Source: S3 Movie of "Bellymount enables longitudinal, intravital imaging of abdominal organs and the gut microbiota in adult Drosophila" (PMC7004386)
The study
The authors present a way to image abdominal organs in live, intact adult Drosophila. The fly's ventrolateral abdomen is fixed to a glass coverslip with clear school glue, so that the organs can be viewed through the unopened cuticle.

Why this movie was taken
It explores whether the mount is useful for digestive studies. One glued adult (the paper used females; genotype not stated for this movie) is offered a wick placed near its proboscis and soaked in 5% sucrose water coloured with the dye Brilliant Blue FCF. Blue marks the dyed liquid; there is no fluorescent marker. It is a single-panel, low-magnification colour view from a USB microscope, acquired at 2 frames per second over a 45-min session. The printed clock reads minutes:seconds, from 07:00 to 44:59 in the usable frames. Many frames in the file are repeats. No scale is given.

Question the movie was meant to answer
What does a mounted fly do with the offered liquid, and can any digestive activity be followed through the abdominal wall over time?

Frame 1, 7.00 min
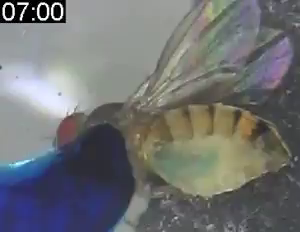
The adult fly has already drunk some of the dyed sucrose: dye shows through the pale ventrolateral wall as a diffuse, soft-edged patch in the front half of the abdomen, while the rear half looks free of it. The mouthparts cannot be seen, because the dyed liquid covers the underside of the head and part of the thorax, so I infer swallowing from the dye inside rather than from any proboscis movement.

From other work, sugar-sensing neurons on the labellum and legs trigger proboscis extension, and pharyngeal muscles pump liquid into the oesophagus. At the foregut–midgut junction it can enter the midgut, where sugars are digested and absorbed, or be diverted into the crop, a muscular, expandable storage sac in the anterior ventral abdomen. Crop contractions and valves later release the meal to the midgut, and residue leaves through the hindgut.

The patch's position fits a partly filled crop, but dyed anterior midgut could lie in the same place, and the outline is too blurred to decide. The sucrose supplies the meal and the dye reports only where liquid goes, not absorption. The experiment now asks whether the restrained fly keeps drinking, and whether filling, movement or emptying can be followed through intact cuticle.

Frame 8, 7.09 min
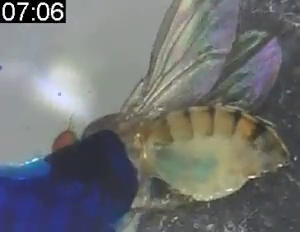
The fly dips its head deeper into the sucrose within about six seconds, while its glued abdomen stays put. More of the eye is now submerged, and the top of the thorax has dropped too, so the body has moved rather than the liquid simply rising over it. The wings have also swung to a new angle. Neck muscles and flexion at the waist probably produce the dip, and the muscles at the wing base probably reposition the wings, so the glue leaves the front of the body mobile.

The posture would bring the labellum into the meal and suits feeding, but it could equally be struggling or grooming, because the proboscis is still hidden and no swallow can be seen.

The dye patch in the front of the abdomen keeps nearly the same extent and strength, and the rear remains clear. Six seconds may be too short for a few gulps to enlarge a store visibly through this cuticle, so the lack of change does not show that drinking has stopped.

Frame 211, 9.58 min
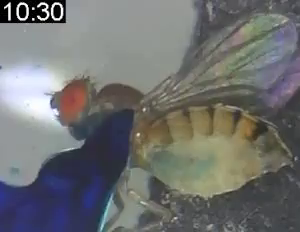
The fly keeps its head in the sucrose for more than two minutes, then withdraws between 09:24 and 09:54 on the clock. By 10:30 the head and thorax stand well clear, and the wings have swung back over the abdomen. The thorax has risen too, so the fly has moved, although the liquid edge has also receded. Neck, waist and leg muscles probably drive the lift.

The underside of the head now emerges dark with dye, still close to the liquid. It may include the proboscis, but I cannot tell whether it is extended or swallowing.

Despite the long immersion, the abdominal dye patch has not grown, which weakens the case for steady net filling. Intake may have been small, or matched by outflow. The patch looks somewhat paler at the end, but a slight shift of the abdomen or change in lighting could cause that, so it does not establish emptying. The rear abdomen still shows no dye. Satiety or escape from excess liquid could each explain the withdrawal.

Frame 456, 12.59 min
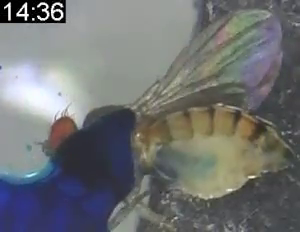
The fly probably voids liquid while it keeps returning to the sucrose. Between 12:00 and 12:06 a large glistening drop appears against the abdomen's tip, with no head or leg near it, then shrinks away over about a minute and a half. The drop looks faintly dye-tinted against the surrounding glue, and the tip behind it takes up a slight tint that persists. In other work flies excrete this dye after eating it [PMC6070562], so watery excreta is the likeliest reading, although dyed liquid creeping along the glue cannot be excluded.

The head bobs throughout, often lifting clear of the sucrose until 14:30, then drops by 14:36 to sit with the lower eye submerged and the thorax low. Neck and leg muscles probably drive this to-and-fro, which makes lasting satiety a less likely reason for the earlier withdrawal. Struggling still fits, since the proboscis stays hidden.

The front abdomen changes abruptly between 11:24 and 11:30: its dye patch turns greyer and a thin pale line appears along its lower edge, with a dark strip outside that slowly widens. By 14:36 a darker front zone lies inside this line. New liquid in the crop could contribute, but so could a fold of the body wall, or dyed liquid creeping under the abdomen with the line as its edge. The patch does not extend rearward.

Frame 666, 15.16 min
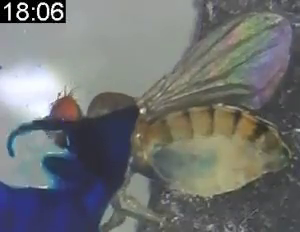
The fly holds its head in the sucrose from 14:36 until at least 16:54, almost motionless, then lifts it clear by 17:30. Such a steady posture suits drinking better than struggling, though swallowing is still hidden. By 18:06 a dye-coated foreleg reaches across the lower eye, its hooked end extending ahead of the face. This is probably the start of head grooming: in other work, flies clean the eyes first with their forelegs, and displacing eye bristles triggers it [PMC11026096]; clinging liquid could do the same. One posture cannot show a sweep, so reaching or struggling remains possible. A dark stub below the leg may be mouthparts, but it does not clearly reach the liquid.

Over these three and a half minutes the abdominal dye gains little length and nothing dyed is seen between it and the tip. The tip, however, keeps the tint it took up after the drop, and glistens again around 15:00 to 15:30. That fits more liquid voided or the tip being extended, without showing its source. The front zone looks rounder and more even than at 14:36, already so by 15:12. A relaxing or shifting crop could do this, but so could a change in how the body wall folds, which makes the earlier darker zone weak evidence for crop filling.

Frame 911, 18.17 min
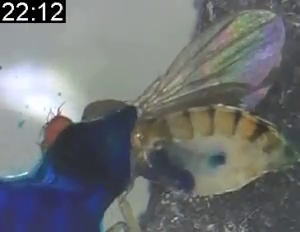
The fly's abdomen shows its first abrupt gain of dye after minutes of stability. The old patch holds steady to 21:00, while the dark strip outside its pale lower line slowly widens. Between 21:00 and 21:06 a very dark band fills the front ventral margin from the waist back, almost at its full size at once, and the pale line vanishes. From 21:54 a separate dark spot appears at the rear of the old patch and is compact and strong by 22:12.

The band lies where the crop would fill, and a burst of drinking could swell it. But a jump within six seconds, after a strip had been creeping in beside that line, suits dyed liquid breaking through between body and glass at least as well. It is as dark as the outside liquid and hides the abdomen's edge. The spot, isolated from the band, is more likely inside: probably a midgut segment that received or squeezed together dyed meal, or moved nearer the wall. No passage between the two is visible.

The foreleg meanwhile is raised across or above the eye at 18:30, 20:06, 21:12 and 21:36, dropping in between. Repeated lifts at differing heights strengthen grooming, though struggling remains possible. By 22:12 the head is low again, and a fresh flush of tint surrounds the abdomen's tip, probably more dyed excreta.

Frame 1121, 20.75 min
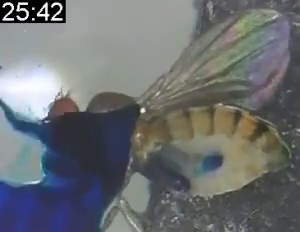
The isolated dye spot in mid-abdomen swells while its rear end stays in place, which suggests dyed meal is collecting in one gut segment, probably midgut. Most of the growth is over by 22:48, and by 25:42 it is a dark oval with a paler tail toward the front ventral side. The tail may be more dilute dye in the same loop. Gut muscle squeezing meal into this loop, or the loop turning toward the wall, could also enlarge the spot, so its growth does not prove fresh intake.

The front ventral band becomes thinner and paler, mainly between 24:20 and 25:00, just as the front of the body lifts. A rising thorax could ease pressure on the crop or draw liquid from under the body. A crop emptying into the midgut would also fit, but the spot began growing while the band was still full and no dye is seen moving between them. The abdomen's tip is drawn out and tinted at 22:24 to 22:48, as in voiding, while the abdomen between it and the spot stays clear.

The head stays low and still until about 24:36, then rises. By 25:42 a dye-coated foreleg reaches up and ahead of the face, hiding the lower eye. With the leg only raised, this could be grooming, reaching or struggling.

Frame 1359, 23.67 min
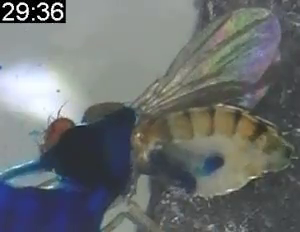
The fly spends most of this interval raising and lowering a dye-coated foreleg rather than settling to drink. The leg arches over or across the face at 25:48, 27:12, 27:36 and 28:36 to 28:48, and is down in between, when the head lifts clear of the sucrose, as at 26:18 and 28:24. Repeated strokes at differing heights over the eye suit grooming of a wetted head better than a single reach, though no stroke is caught in full and struggling remains possible.

The mid-abdominal dye spot holds its rear end in place but lengthens a little forward, mostly around 27:00, as its tail darkens. This gut segment, probably midgut, is therefore retaining its contents while some meal spreads along it. The front ventral band stays thin to about 29:00, then is darker and fuller by 29:36, just as the thorax drops and the abdomen's lower edge shifts. Body movement pressing the crop against the wall, or drawing liquid beneath the abdomen, fits this timing best; a quick drink remains possible. This return weakens the reading of the earlier thinning as lasting crop emptying. The abdomen behind the spot remains free of dye as far as the tinted tip.

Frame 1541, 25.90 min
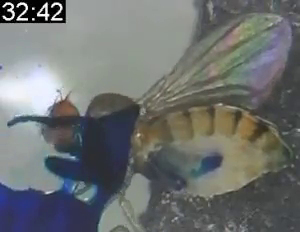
The fly holds its head and thorax low, almost motionless, for about two minutes, then breaks off: the head is partly raised by 32:12 and well clear of the sucrose by 32:42. The still phase would suit drinking, but the mouthparts stay hidden and the abdomen shows little net gain of dye. At the end a dye-coated foreleg lies straight across the eye, as in head grooming, and a blunt dyed part below, probably another leg segment, is flexed. No sweep is seen, so pushing free remains possible.

The front ventral band is fullest just after the thorax drops, eases, swells again near 31:40 as the abdomen flexes, and is thinner and paler by 32:42 with the body raised. Together with its earlier thinning as the body rose and its return as the thorax dropped, this favours posture and abdominal flexing pressing the crop against the wall, or moving liquid under the abdomen, over true filling and emptying. It also changes while the head is still, so posture is not the whole explanation.

The mid-abdominal segment, probably midgut, keeps its rear end in place and enlarges only slightly. No dye is seen between it and the tinted tip, so onward transit from this segment is not visible.

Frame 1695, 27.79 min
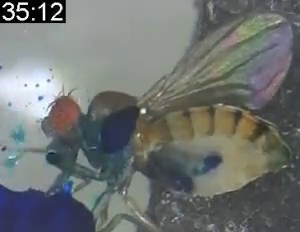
The fly stays lifted out of the sucrose and repeatedly brings its mouth to a wet foreleg. The liquid that bridged the wick to its thorax still holds at 33:36 and has parted by about 33:54, leaving a patch on its side. The blunt part noted earlier proves to be a bent foreleg, its far end in the liquid.

The mouthparts are now exposed under the head. Between 33:48 and 34:42 the head dips several times, and each time a dyed column, probably the other foreleg with liquid clinging to it, runs from the mouth past the knee to the wick; the lifts between break the contact. This suits sipping along a wet leg, or cleaning leg and proboscis, better than escape alone; swallowing is not visible. At 34:54 a large dyed drop and spatter have landed ahead of the face, flicked from a leg or expelled from the mouth. By 35:12 a foreleg reaches across it, the drop is mostly gone, and a longer, probably extended proboscis meets a dark drop at the leg's knee.

The front ventral band becomes fuller with the head up and the bridge gone, which argues against posture and fresh seepage as its only causes. A crop filling or relaxing is more plausible here, though trapped liquid could shift. The midgut-like spot looks slightly smaller, but emptying is unproven.

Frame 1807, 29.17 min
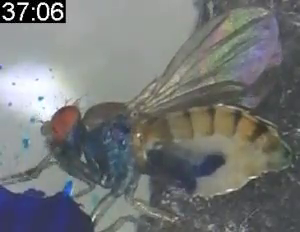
The fly pauses with its mouthparts folded, yet dyed meal spreads inside it, the best sign so far of movement within the gut. The drop at the knee is gone by 35:18, swallowed or spread over the leg. From about 35:24 until 37:00 the head is raised and nearly still, with a blunt, retracted proboscis clear of leg and liquid.

During this pause the midgut-like segment lengthens forward, and its visible dark area grows by nearly half. The growth is under way by 35:30, within about twenty seconds of the last contact between mouth and knee, and its pale tail is dark by 36:12 to 36:30, less continuous at 36:48, then almost joined to the front dye at 37:06. A last swallow could have started it, but most of the spread comes without visible drinking, so gut muscle is probably redistributing meal, perhaps from crop to midgut. The back-and-forth would suit contractions. The front zone does not shrink, however, and overlapping loops could mimic a connection. The abdomen behind the segment stays clear up to the tinted tip.

The liquid on the thorax shrinks steadily, by drying or draining, so some seepage beneath the front abdomen remains possible. By 37:06 the head and thorax drop behind the foreleg, hiding the mouthparts, which fits renewed feeding, grooming or struggling.

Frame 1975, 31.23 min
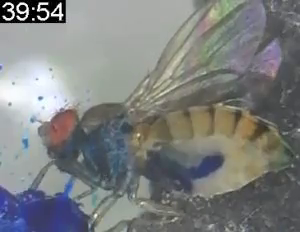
The fly rests, then extends its mouthparts and grooms its head, while its gut keeps the dyed meal in a joined V. From 37:36 to 39:00 the head is nearly still, the mouthparts folded, and a foreleg stands on the wick. The midgut-like segment and front dye are continuous by 37:36 and stay so, which makes the earlier junction more than a passing contraction. Overlapping loops still cannot be excluded.

Fresh spatter above the head by 39:00 was probably flicked from a wet leg between frames. From 39:12 a dark rounded lobe hangs below the head, clear of the forelegs by 39:36, so it is probably the extended proboscis, close to the wick; a brief sip is possible but no swallow is visible. At 39:36 and 39:42 a foreleg is raised over the eye and the top of the head at two angles, as in eye and head cleaning. By 39:54 the lobe is gone and the foreleg is back at the wick.

The front arm of the V is by then narrower, and a pale, diffuse dye patch lies dorsal to it. The crop may be passing meal on, or may have contracted or sunk away from the wall; the rear arm does not clearly enlarge, so net transfer is unproven. The abdomen behind the loop stays clear up to the tinted tip.

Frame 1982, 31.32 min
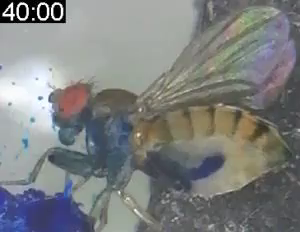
The fly pushes its front body up and back within six seconds, and its proboscis comes into view. The head and thorax rise off the foreleg, the legs are reset and the wings swing down toward the abdomen, probably by leg and flight-base muscles in a grooming or escape effort. A rounded, dye-tinted lobe now hangs from the head, separate from the leg, so it is probably the partly extended proboscis with its labellum, perhaps holding a drop of swallowed or regurgitated liquid. It resembles the lobe seen near the wick about half a minute earlier. Sugar on the leg or labellum could trigger extension, but the tip touches neither leg nor wick, so no drinking is shown.

The gut's V of dye and the diffuse patch dorsal to it barely change despite this large lift. Posture alone therefore does not readily reshape them here, although one movement cannot exclude it. No dye is seen between the loop and the tinted abdominal tip.

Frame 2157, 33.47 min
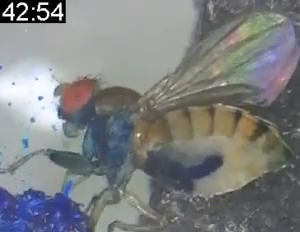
The fly repeatedly brings its mouthparts and forelegs together while its gut goes on reshaping the stored meal. The head hangs low over the knee from 40:06, and at 40:54 the extended proboscis reaches the knee. Between 41:24 and 41:42, with the head raised, a foreleg is lifted to the mouth at several angles, and the head dips to the knee again at 42:00. Cleaning leg and proboscis, or licking sugar off the leg, would suit this sequence better than escape alone, although no swallow is visible.

The rounded lobe reappears after each dip but becomes paler by 42:24 to 42:54, and never reaches the wick. Its reappearance favours a labellum over a hanging drop. Wiping or swallowing its dye coat could pale it; a drop held on the tip remains possible.

In the gut, the V's bend thickens and its arms look more evenly dark by 42:54, with small outline changes on the way. Muscle contractions probably mix or shift meal within this loop, since no drinking from the wick is seen, but rotation or overlap could contribute. Net crop emptying is not shown, and no dye is seen passing from the loop toward the tinted tip.

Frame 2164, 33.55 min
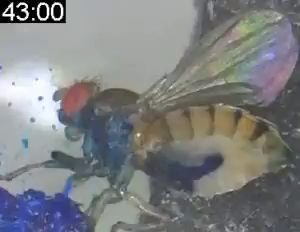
The fly resets its forelegs within six seconds while its gut holds the meal in place. The two forelegs, nearly overlapping before, now separate: one shows a blunt, dye-darkened end raised toward the mouthparts, probably a knee with the shin folded back out of view, while the other reaches forward lower down. Leg muscles probably drive this as part of grooming or a push against the mount. No rubbing or sweep is visible, so neither is established.

The head tips slightly down and back, bringing the pale, rounded proboscis lobe closer to the thorax. The lobe keeps its shape and touches neither leg nor wick, which again suits a labellum better than a loose drop and shows no drinking.

The dyed V keeps its bend and rear arm as the front body moves, so the thickening seen by 42:54 persists at least briefly. Slight softening of the front arm is too small to call a contraction, and the abdomen behind the loop stays clear up to the tinted tip.

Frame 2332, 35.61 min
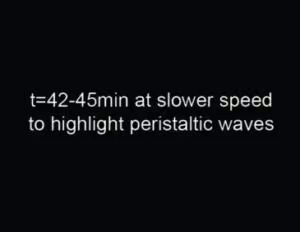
The fly is out of view here: after 43:00 the movie cuts to a title card, so nothing new can be said about its feeding or gut, and the interval is not time elapsed for the animal. The card announces a slower replay of 42 to 45 minutes to highlight peristaltic waves, so the authors attribute the late dye movements to gut muscle. That agrees with my tentative reading of the thickening V-shaped loop, but it is their interpretation, not new evidence.

In other work, circular and longitudinal muscles around the fly midgut, and the muscle coat of the crop, contract spontaneously and under neural and hormonal control, mixing and moving food. A true wave should appear as a narrowing that travels along the dyed loop, with dye displaced ahead of it. Narrowing and refilling in place would suggest mixing, while a shift of the whole loop would suggest body movement. Onward transit would need dye to be seen leaving the loop rearward; the tint already at the abdominal tip does not show that by itself.

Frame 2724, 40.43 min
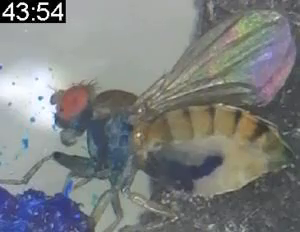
The fly grooms its head briefly and then stands almost still, while its gut keeps reshaping the stored meal, which is the clearest support so far for gut muscle at work. In the slowed replay, covering about one minute of its life (42:56 to 43:54), the head bobs and the legs shift at first. At 43:25 and 43:26 a foreleg swings up in front of the face and over the antennae, and it is down again by 43:29: a head-cleaning stroke followed through its rise. The proboscis lobe stays clear of leg and wick, so drinking is not evident.

After the stroke, head and thorax barely shift, so a large posture change does not readily explain what follows. Within the V, the rear arm is smooth and full around 43:29 to 43:37, then notched and narrower in its middle at moments from about 43:41, including 43:49 and 43:54. Both arms stay joined and the rear tip holds its place, so local squeezing and mixing, probably by circular muscle, fits better than a shift of the whole loop. The notches come and go within seconds and none can be followed securely along the arm, so a travelling peristaltic wave and its direction remain unproven.

No dye is seen leaving the loop toward the tinted tip, so the meal is being moved about without visible onward transit.

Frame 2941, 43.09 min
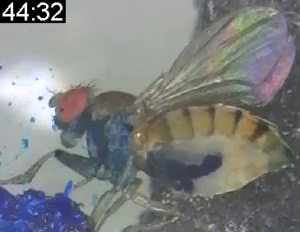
The fly's gut squeezes its meal locally and repeatedly while the front of the body is quiet, which strengthens the case for circular muscle acting on the loop. In the slowed replay (about 38 seconds of its life), the middle of the V's rear arm is narrow until about 43:58, broad from 44:00 to 44:13, narrow for moments between 44:15 and 44:22, and narrow again from 44:27 to 44:31. By 44:32 it has a rounded, fuller tip behind a slimmer, notched neck. A contraction at the neck would push dyed meal into the tip, and the tip's unchanged position argues against the whole loop sliding; slight rotation could still mimic this.

The legs reset between 44:13 and 44:19, with the foreleg's thigh tilting and a rear leg shifting, probably a postural adjustment. They then stay put while the last notch deepens, so leg movement is an unlikely direct cause. The proboscis lobe touches neither leg nor wick, so drinking is not evident.

The squeeze is almost simultaneous along the middle of the arm. Changes nearer the tip may come about a second earlier, too close to the time resolution here to give a direction. Mixing in place therefore fits as well as the peristaltic wave announced by the authors. The front arm stays joined, and no dye is seen passing rearward to the tinted tip.

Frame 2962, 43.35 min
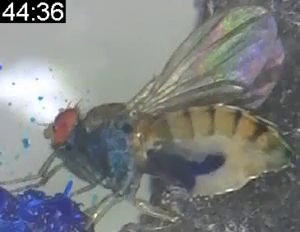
The fly lowers its head and gathers both forelegs beneath its mouth within three seconds, while its gut reshapes the meal again. By 44:33 the head and thorax have dropped and one foreleg's knee is raised to the mouthparts. The other thigh stays lower until 44:34, then lies alongside it by 44:35, and the posture holds to 44:36. Neck and leg muscles probably drive this. Bringing both legs to the mouth fits proboscis or leg cleaning, or licking sugar, better than random struggling, but no rub is visible and the proboscis lobe is now hidden, so swallowing cannot be judged.

The rear arm of the V loses its knobbly neck and becomes smoother, with a less bulbous tip, while the front arm widens at the same moment. Circular muscle relaxing after the squeeze would let meal flow back and even out the rear arm. The thorax dropped at the same time, however, and the front dye has widened with such drops before, so pressure or slight rotation probably contributes. No narrowing is followed along the gut, and no dye is seen passing rearward to the tinted tip.

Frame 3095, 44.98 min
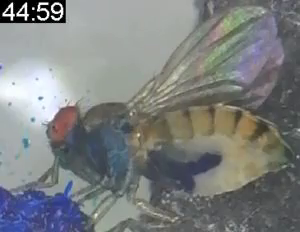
The fly's gut appears to squeeze the loop once more and then let go, as repeated muscle contraction would predict. The middle of the V's rear arm is notched and lobed from about 44:42 to 44:50. By 44:53 it is smooth and fuller again and stays so to 44:59, while its tip is drawn slightly forward. Circular muscle probably forms and releases the notch, and shortening by longitudinal muscle or slight rotation could draw in the tip. The abdominal bands stay put, so sliding of the whole body is unlikely.

The fly turns or tilts its head by 44:44, hiding the antennal lobe, so a small pressure effect is possible, but the thorax holds still while the notch comes and goes. Its foreleg shins steepen and separate by 44:55, after the notch has relaxed. No rubbing or drinking is visible.

The recurring notches favour repeated contraction, but none can be tracked along the arm, so mixing remains as plausible as a directed wave. The movie ends showing dyed meal reshaped inside the fly. The abdominal tip is tinted, but no dye is seen travelling from the loop toward it.

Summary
A fly sucks sugar water through its proboscis. From other work, the meal enters the midgut or is stored in the crop, and gut muscle then mixes and moves it. Here the glued fly already held a diffuse dye patch in the front abdomen at 07:00. It repeatedly lowered its head into the sucrose, including a still bout from 14:36 to 16:54, and groomed its head with a wet foreleg. At 12:06 a faintly dye-tinted drop appeared at the abdomen's tip, probably excreta, and the tip stayed tinted. Between 21:00 and 21:06 a dark front ventral band appeared, crop or seepage under the body, and from 21:54 a separate mid-abdominal spot, probably midgut. The spot enlarged by 25:42; the band widened and thinned largely as the front body dropped and rose, though not always. After leaving the liquid by 32:42, the fly brought its mouthparts to wet forelegs. From 35:30 to 37:36, mostly without visible drinking, the spot lengthened forward and joined the front dye in a V. Its rear arm then notched and smoothed repeatedly (43:49 to 44:53), probably through circular-muscle contractions.

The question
The movie answers partly. The mounted fly repeatedly puts its head in the sucrose, and dyed meal builds up inside it, so drinking is very likely, although no swallow is visible. Digestive activity can be followed as storage, redistribution, local squeezing and probably voiding: compare 12:00 with 12:12, then 07:00, 22:12, 37:06 and 43:00, then 44:05 with 44:32. The mid-abdominal dye is the strongest evidence; the front band could include liquid outside the body. The authors call the late movements peristaltic waves, but I could not track a narrowing along the loop. Crop-to-midgut transfer and absorption are not shown, and no dye is seen moving from the loop to the hindgut.

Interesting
1. A drop appears at the abdominal tip between 12:00 and 12:06 and shrinks within about 90 seconds; the tip is tinted afterwards and flushes again at 22:12, but not before 12:00. Some early meal may have passed through quickly, or dye may have spread along cuticle or glue. The drop is clear, its dye content moderately so; collect and assay it, and repeat with dye applied only outside.

2. The mid-abdominal segment keeps an abrupt rear end in nearly the same place from 22:12 to about 44:50, despite changing shape ahead of it. A constricted midgut region may retain the meal, or the gut may turn away from the wall there. The persistence is clear, the cause uncertain; image a gut-muscle reporter with fluorescent food.

3. The segment's dark area grows by nearly half between 35:06 and 36:30, mostly with the proboscis retracted, though soon after the mouth met a wet knee. Gut muscle may redistribute stored meal between drinks. Moderate confidence in internal movement, low in a crop source; silence crop or midgut motor neurons, or track a labelled meal after removing the wick.

